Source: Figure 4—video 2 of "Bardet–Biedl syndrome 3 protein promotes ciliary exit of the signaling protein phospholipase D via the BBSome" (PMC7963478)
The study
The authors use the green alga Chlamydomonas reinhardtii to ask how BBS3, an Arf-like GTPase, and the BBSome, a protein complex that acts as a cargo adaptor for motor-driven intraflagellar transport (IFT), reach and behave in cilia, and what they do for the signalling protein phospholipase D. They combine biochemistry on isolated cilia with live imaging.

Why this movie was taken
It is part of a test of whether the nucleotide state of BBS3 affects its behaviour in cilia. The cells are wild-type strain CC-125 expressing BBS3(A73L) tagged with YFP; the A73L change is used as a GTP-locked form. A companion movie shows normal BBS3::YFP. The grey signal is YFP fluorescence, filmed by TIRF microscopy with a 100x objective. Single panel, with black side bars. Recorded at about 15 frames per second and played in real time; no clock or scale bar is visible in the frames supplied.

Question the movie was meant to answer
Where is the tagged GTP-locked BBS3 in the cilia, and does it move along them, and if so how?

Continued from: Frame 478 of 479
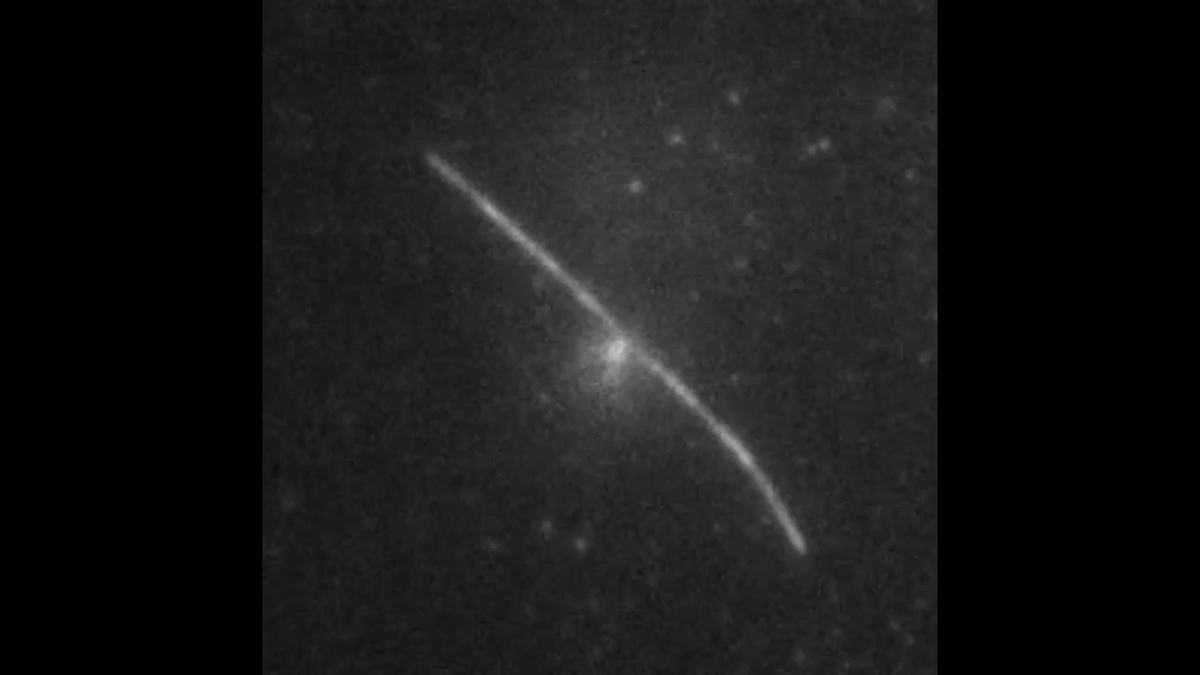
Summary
A *Chlamydomonas* cell, its two cilia held against the glass, keeps GTP-locked BBS3 along both cilia from near the base to the tip for about 16 s (240 images at 15 per second, each held for two frames). In other work on this alga, BBSomes ride IFT trains at about 2 µm/s outward and 3 µm/s inward [PMC5703605]; a protein moving independently in the membrane would instead spread by diffusion. BBS3(A73L)::YFP stays almost continuous. Patches flash on it, mostly for a single image, at scattered places and without a run. Longer stretches of the curved cilium dim or brighten within 0.07 to 0.2 s, at about 3.6 and 6.0 s, and its inner third flares at about 11 s; these are too fast or too broad for transport and probably reflect contact with the glass, although the cilium's outline hardly moves. The pool at the ciliary bases opens into a hooked shape within about 0.2 s at 4 s, keeps it until about 9.5 s, and is compact again by the end. The cilia show no matching filling or draining, and little bleaching.

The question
The movie answers most of this. The location is clear: GTP-locked BBS3 occupies both cilia along their length and concentrates near their bases, as frames 1, 126, 196, 384 and 478 show. It does not move mainly by IFT. In a companion movie of the BBSome subunit BBS5, trains form obvious straight tracks, while here no line of movement at IFT speeds rises above chance. A train adding about a fifth to the local signal would have stood out; one adding a tenth would not, so sparse riders could be hidden. The companion normal BBS3::YFP looks alike, with filled cilia and no obvious tracks, so locking GTP makes no difference that can be seen at this level. Mainly diffusion is therefore the best reading, by inference: the speed of spreading and membrane association are not measured.

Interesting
First, the flicker of BBS3 along the cilium loses nearly all memory within one or two images (about 0.1 s), and no position, including the bend, collects more patches than chance would give. Molecules tethered for a second would look steadier. The brighter basal pool flickers less than the cilia, so camera noise is probably not the whole cause, but fluorophore blinking and contact with the glass could contribute. I am fairly sure there is no strong binding site, less sure of the cause of the flicker. Photobleaching a short stretch, or a membrane dye imaged alongside, would separate these.

Second, neither tip gathers BBS3 lastingly, although IFT trains turn around there; the curved tip brightens only for moments (around 12.8 s). GTP-locking may not be enough to hold it at the tip, or tip binding may be too brief or too scarce to see. I am fairly sure there is no strong tip pool. Sparse single-molecule imaging with labelled BBSomes could measure tip dwell times.

Third, the basal pool opens arms into the cell body just after the inner part of the curved cilium dims, then slowly becomes compact. A rocking of the cell apex in the TIRF layer would explain both; recruitment of BBS3 to basal-body-associated structures or nearby membrane would explain only the first. Confidence in its identity is low. Basal-body and membrane markers with 3D imaging would help, and bleaching one cilium would test whether this pool supplies it.

